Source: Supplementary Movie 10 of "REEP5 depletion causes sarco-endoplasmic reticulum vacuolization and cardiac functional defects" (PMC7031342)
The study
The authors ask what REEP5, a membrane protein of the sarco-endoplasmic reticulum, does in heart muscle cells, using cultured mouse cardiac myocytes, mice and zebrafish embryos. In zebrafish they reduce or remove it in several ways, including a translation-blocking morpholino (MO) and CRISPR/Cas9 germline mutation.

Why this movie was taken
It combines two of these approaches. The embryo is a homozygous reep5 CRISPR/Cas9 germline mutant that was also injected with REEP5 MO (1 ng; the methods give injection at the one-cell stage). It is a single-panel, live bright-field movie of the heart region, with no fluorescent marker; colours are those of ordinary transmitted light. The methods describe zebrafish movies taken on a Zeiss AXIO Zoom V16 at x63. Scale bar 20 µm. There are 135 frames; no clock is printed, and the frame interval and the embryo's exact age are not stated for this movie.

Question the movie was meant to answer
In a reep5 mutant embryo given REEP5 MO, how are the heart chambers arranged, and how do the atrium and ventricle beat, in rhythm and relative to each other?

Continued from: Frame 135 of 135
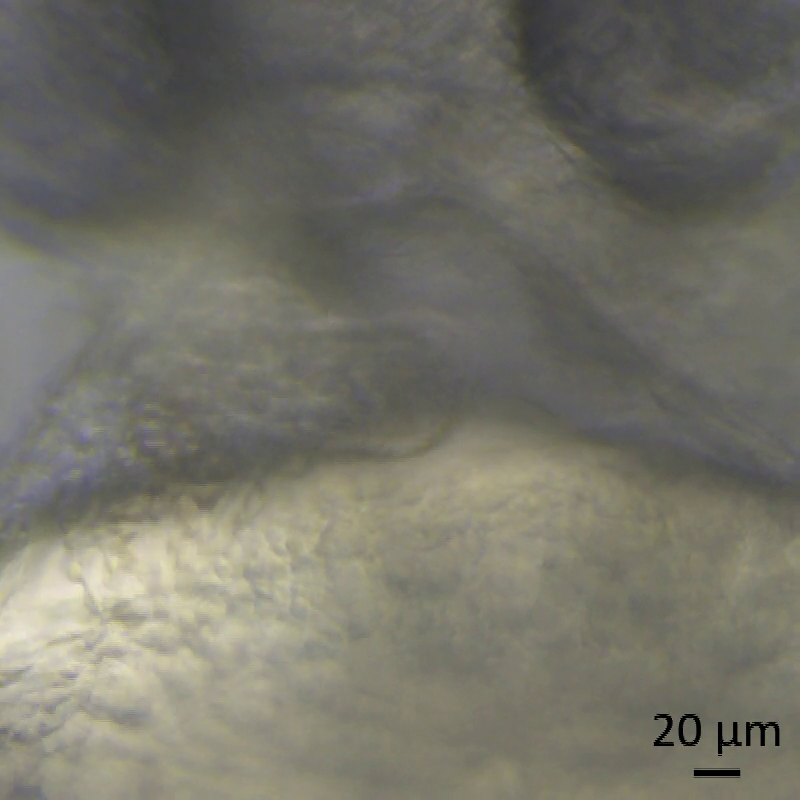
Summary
This embryonic heart runs a steady two-chamber pump: the probable atrium fills from veins over the yolk, then fills the probable ventricle, which contracts more slowly than it fills. The ventricle is blood-rich in frame 1, contracts until frame 8, and is round and dark with haemoglobin again at frames 9 to 10. It narrows from about 90 µm when full to about 40 µm at its smallest (frames 8 and 40) while its neighbour collects blood, and refills within about two frames as the neighbour empties. Eleven beats between frames 10 and 128 give a period of about 10.7 frames. Peak filling at frame 107 and late contraction at frame 135 resemble earlier beats, so no progressive failure is visible. In every part of the movie blood tint peaks first at the yolk margin, then deeper in the atrium, then in the ventricle, which gives the flow its direction. The embryo drifts by roughly 9 to 13 µm, which probably explains the slow slope of the yolk edge in the kymograph. The movie reports wall motion and blood, not calcium; in adult zebrafish heart muscle both membrane calcium entry and sarcoplasmic reticulum release contribute to force (PMC4418605).

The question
The movie answers most of this. The chambers lie side by side throughout (frames 1, 39, 108). The looped fish heart is a flat S (PMC8354640), and the uninjected germline mutant of Supplementary Movie 9, described as phenotypically normal, shows the same layout; the legend of this movie also gives normal chamber orientation. Incomplete looping is therefore not supported. The chambers beat alternately, one to one, in all twelve ventricular fillings, with intervals of 10.3 to 10.9 frames and no dropped beat. Atrial emptying and ventricular filling show at frames 8 to 10, 51 to 53 and 126 to 128; ventricular contraction with atrial filling shows at frames 121 to 125 and 130 to 135. Chamber identity is inferred from flow. With about 11 frames per beat and no frame interval, heart rate, small irregularities and conduction delay cannot be measured. Without a stage-matched wild-type control in the same view, mild weakness or REEP5's contribution cannot be judged.

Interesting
First, if this were an unmirrored ventral view, the probable atrium would lie on the embryo's right, whereas it normally lies on the left. Supplementary Movie 9 shows the atrium on the same side of the picture and is called normal, so a flipped image or a different viewing side is more likely than reversed laterality. Orientation records, or *myl7* and *spaw* staining across siblings, would settle it.

Second, the ventricle gains its blood in one to two frames but loses it over about three and narrows for longer still, in every beat. Supplementary Movie 9 shows the same kind of asymmetry, so it is not peculiar to the double targeting; effective atrial ejection into a relaxed ventricle is the simplest cause. High-speed imaging with a calcium reporter, alongside wild-type siblings, would test relaxation directly.

Third, clear space around the heart could be pericardial oedema or just normal space seen from this angle. A similar space surrounds the heart in Supplementary Movie 9, which favours the second reading. Confidence is low; lateral views, pericardial area, stroke volume and control-morpholino embryos would distinguish these.

